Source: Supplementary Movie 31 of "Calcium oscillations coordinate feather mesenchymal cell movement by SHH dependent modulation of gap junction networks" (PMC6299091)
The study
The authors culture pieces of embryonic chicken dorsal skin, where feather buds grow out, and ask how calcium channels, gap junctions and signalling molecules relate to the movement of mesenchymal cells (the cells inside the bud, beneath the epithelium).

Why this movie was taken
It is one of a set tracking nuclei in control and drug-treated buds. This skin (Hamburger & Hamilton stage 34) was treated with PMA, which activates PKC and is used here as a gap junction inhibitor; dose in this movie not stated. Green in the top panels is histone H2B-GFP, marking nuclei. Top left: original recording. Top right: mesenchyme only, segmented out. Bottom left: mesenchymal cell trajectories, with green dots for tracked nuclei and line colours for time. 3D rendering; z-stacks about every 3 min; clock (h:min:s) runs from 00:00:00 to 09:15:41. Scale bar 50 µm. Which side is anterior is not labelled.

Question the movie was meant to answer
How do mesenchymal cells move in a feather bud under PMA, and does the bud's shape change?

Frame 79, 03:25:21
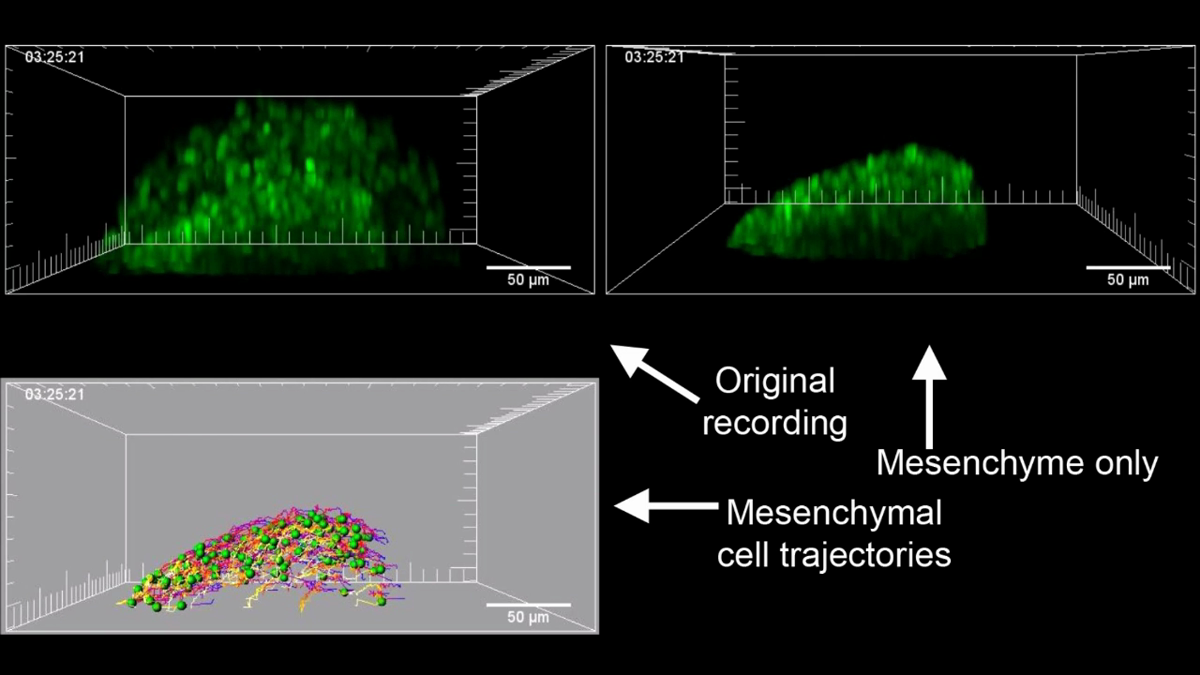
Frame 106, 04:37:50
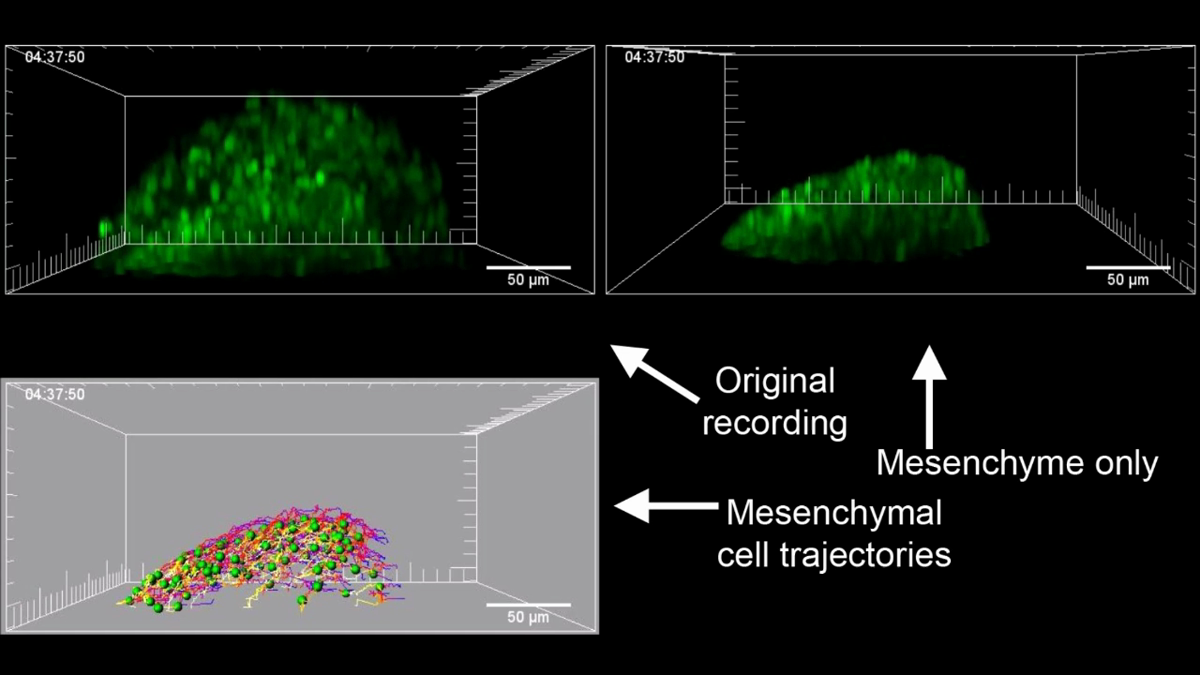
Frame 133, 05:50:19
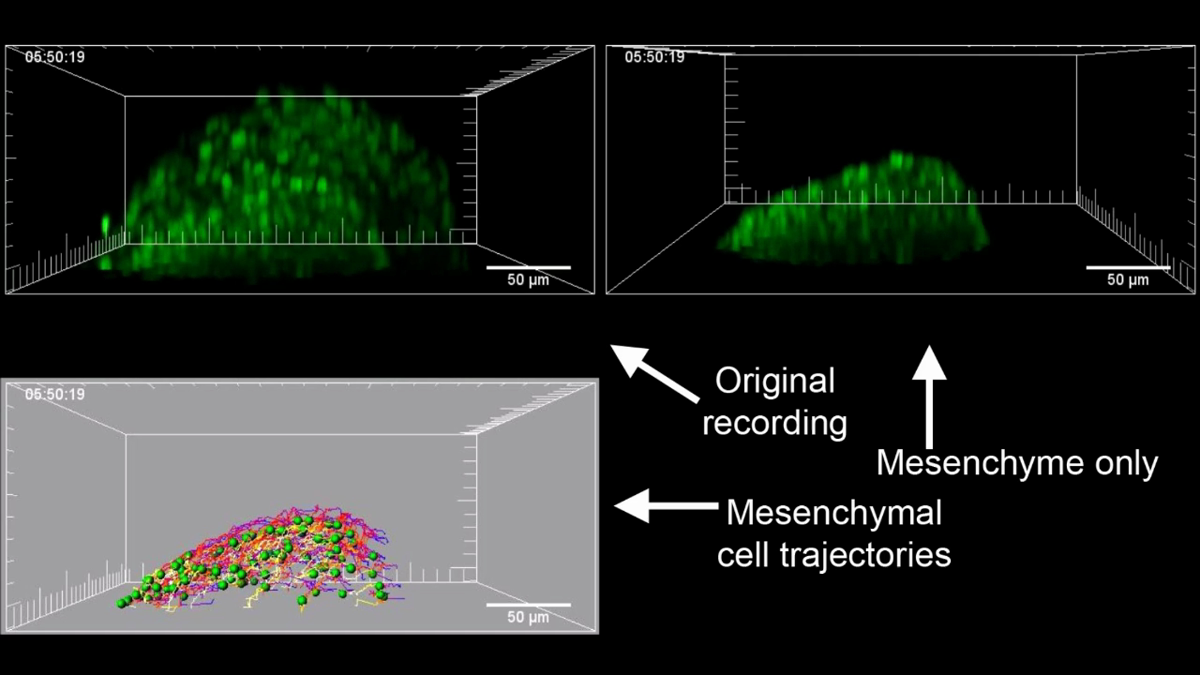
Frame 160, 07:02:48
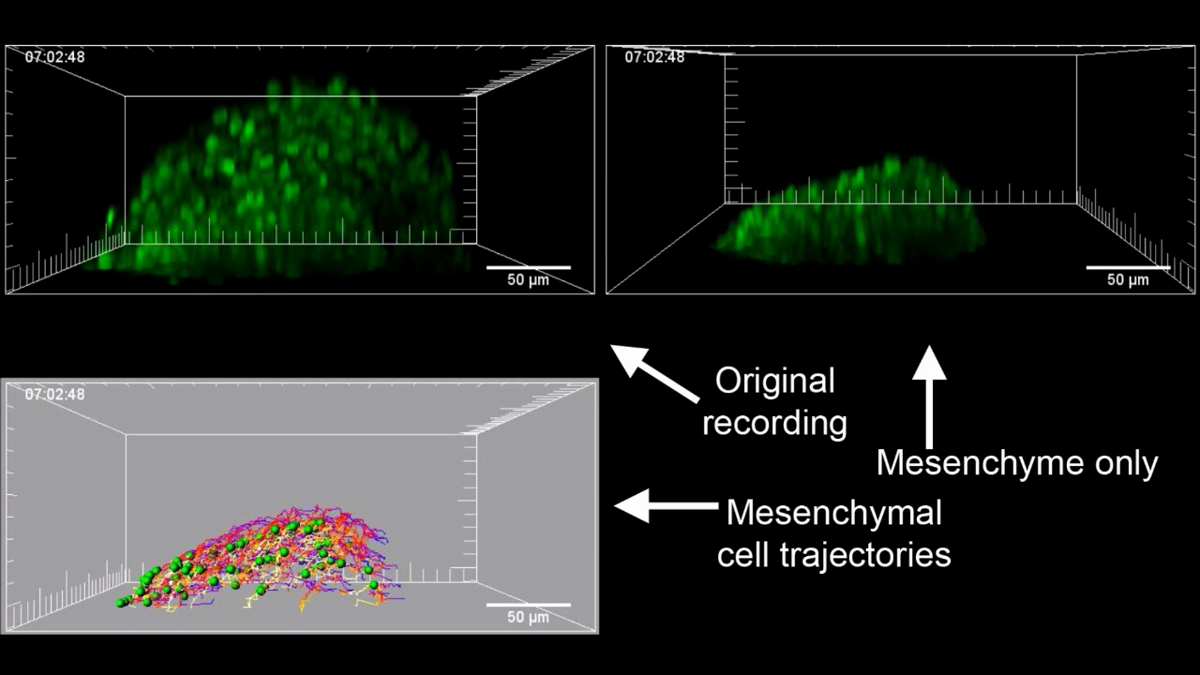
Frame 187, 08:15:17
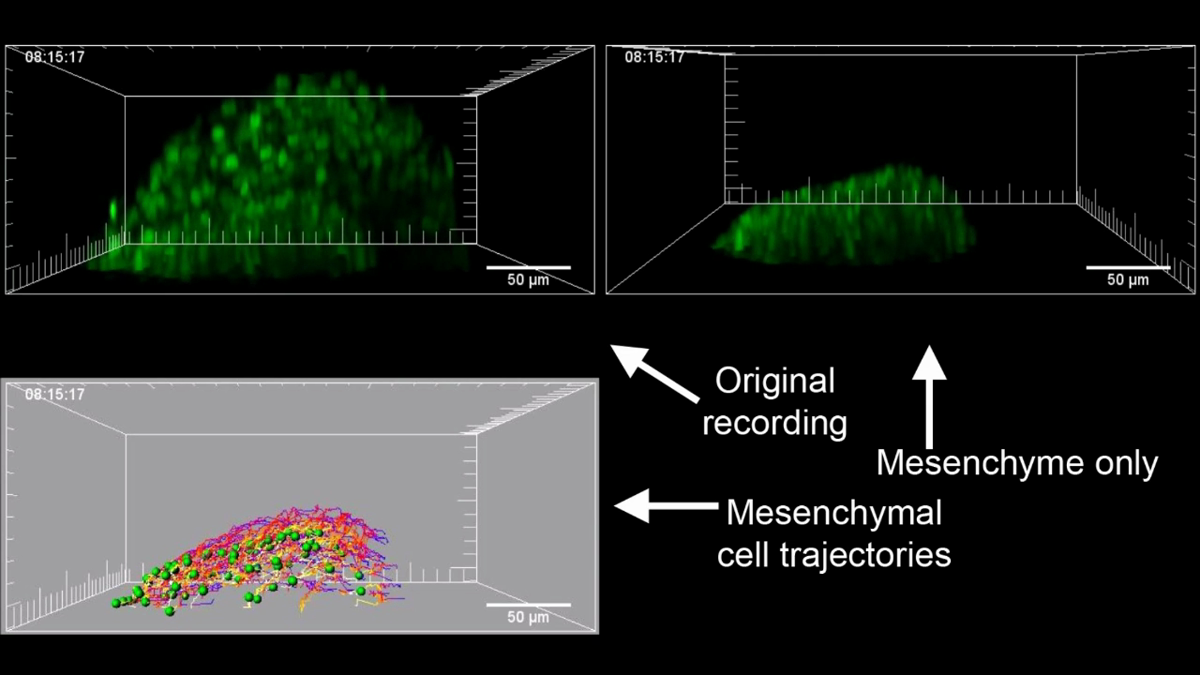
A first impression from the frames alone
Cap and core crest separate vertically, yet nuclei still fill the space between them. Seen: the segmented crest drops about 20 µm while the summit rises at least 20 µm before reaching the probable top of the volume, and the widening zone contains nuclei with no obvious dark gap. Inference: the epithelium may be thickening or stratifying, upper mesenchymal cells may have been left outside the segmentation, or cells may be entering from along the viewing direction. Growth in height with a sinking core would separate epithelial doming from mesenchymal elongation.

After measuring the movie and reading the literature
Feather bud's outer zone rises while core sinks
In the single PMA-treated chick feather bud filmed this way, nuclei in the outer zone moved up while nuclei in the inner core moved down and sideways, and the zone between bud top and core nearly doubled in depth; whether the skin layer itself thickened could not be tested.

Three things are untested: which tissue makes up the deepening zone, whether another PMA bud does the same, and whether PMA causes it. The movie is one projected bud without an epithelial marker.

A feather bud is a dome of epithelium over a mesenchymal core. In the one untreated bud, core nuclei rise about 20 µm, the zone above them about 19 µm, and the depth between summit and core goes from 39 to 32 µm, with late clipping. In 4 of 4 other nuclear movies, control and three drugs, both parts rise.

The PMA bud, 1 of 1, differs. After correcting for the panels' different cameras, zone depth grows from 35 to 63 µm. The zone moves up in 13 of 13 time steps, 21 µm in all; the core moves down in 8 of 13 and up in none, 10 µm in all, and about 32 µm left. Kymographs show the divergence. Drift would move both together. The 31 µm divergence exceeds the roughly 10 µm inconsistency that this measure shows in the nifedipine and cyclopamine movies.

Several measurements cut against a simple reading. The segmented crest falls 13.2 µm, but nuclei just beneath predict 5.9 µm. That suggests cells lost from a dimming mask, though the same test misses by up to 6 µm elsewhere. Nuclear peaks in the zone rise from 34 to 65 at constant projected density, but rise in every other movie too, so they do not show added cells under PMA. Depth on the axis dips between frames 121 and 151, and the boundary's contrast weakens. The space is not filled everywhere: on the right flank intensity falls from 85 to 11 while the outer shell stays visible. That may be a cell-poor space or dim, deep tissue.

So relative movement is well supported in this bud; epithelial thickening and uncounted mesenchyme remain about equally likely.

The source paper already reports the core's downward, anterior movement. What is left as new is the outer zone rising meanwhile, unmentioned in passages I read. One legend says PMA cells moved upward, contradicting text and movie. I saw Fig. 6 but not the images of Supplementary Figs 6, 9 and 10, which may bear on this. The nearest other paper opened describes condensates protruding through epithelium; six searches found no PMA match.

Deciding test: sections at both ends with TP63 or LCAM, vimentin, laminin and EdU, in several PMA and control buds.

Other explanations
1. Segmentation artefact as the whole cause, about 0.1; as part of the crest drop, about 0.6. For: crest -13.2 versus -5.9 µm predicted, and the core dims. Control (26.8/25.5) and nifedipine (27.1/27.2) agree, but carbenoxolone (49.4/55.2) and cyclopamine (26.2/29.1) miss by 3-6 µm, so the 7 µm mismatch is only a little above the test's error. Against as sole cause: nuclei inside the core do move down and left.
2. Upper mesenchymal cells left out of, or escaping, the mask, about 0.35. For: the mismatch; at x about 310 a bright streak follows the crest and later a streak lies above the mask. Against: most streaks above the boundary rise from early on; front-wall nuclei projected over the core mimic crossings. Not excluded.
3. Epithelial thickening or stratification, about 0.35. For: depth 35>63 µm with unchanged projected density. Against: no marker or section; rising peak counts occur in all movies; steeper walls would also deepen the projection.
4. Entry along the viewing direction, about 0.1; depth not recoverable.
5. Fluid or cell-poor space: about 0.4 on the right flank, 0.05 at the summit. Deep, shadowed or weakly labelled tissue can look the same.
6. Drift or camera: rejected for the divergence. Clipping can only hide late rise.

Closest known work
Nearest opened: PMC6299091, the source. Same: the core's downward, anterior movement under PMA. Left as new: the outer zone rising at the same time, its deepening and the flank gap, subject to the unseen supplementary images. 
PMC13226717 (opened, passages): chick and quail skin with H2B imaging; dermal condensates protrude through softened epithelium and elongation stretches it. Same tissue; no PMA in the passages returned. 
PMC8214094 (opened, passages): summarises the 2018 paper as drugs including PMA making cells move upward without A-P alignment, at odds with this movie. 
PMC11161087, PMC10553821, PMC6383868: search results only, not opened. Six searches returned no matching case.

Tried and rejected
Comparing summit and crest across panels without correction: rejected, cameras differ by 23-26 px. Stage drift: rejected, parts move oppositely. Fading mask as sole cause: nuclei under the crest still predict -5.9 of -13.2 µm; test error up to about 6 µm. Nuclear counting as proof of cells added under PMA: rejected, peaks rise in all five movies. Second PMA bud in calcium movie 27: too sparse. First block-matching run returned no output, replaced by a check. Shells in the carbenoxolone and cyclopamine movies are sparsely labelled, so their depth is weak evidence (cyclopamine jumps to 29.7 µm at the last point).

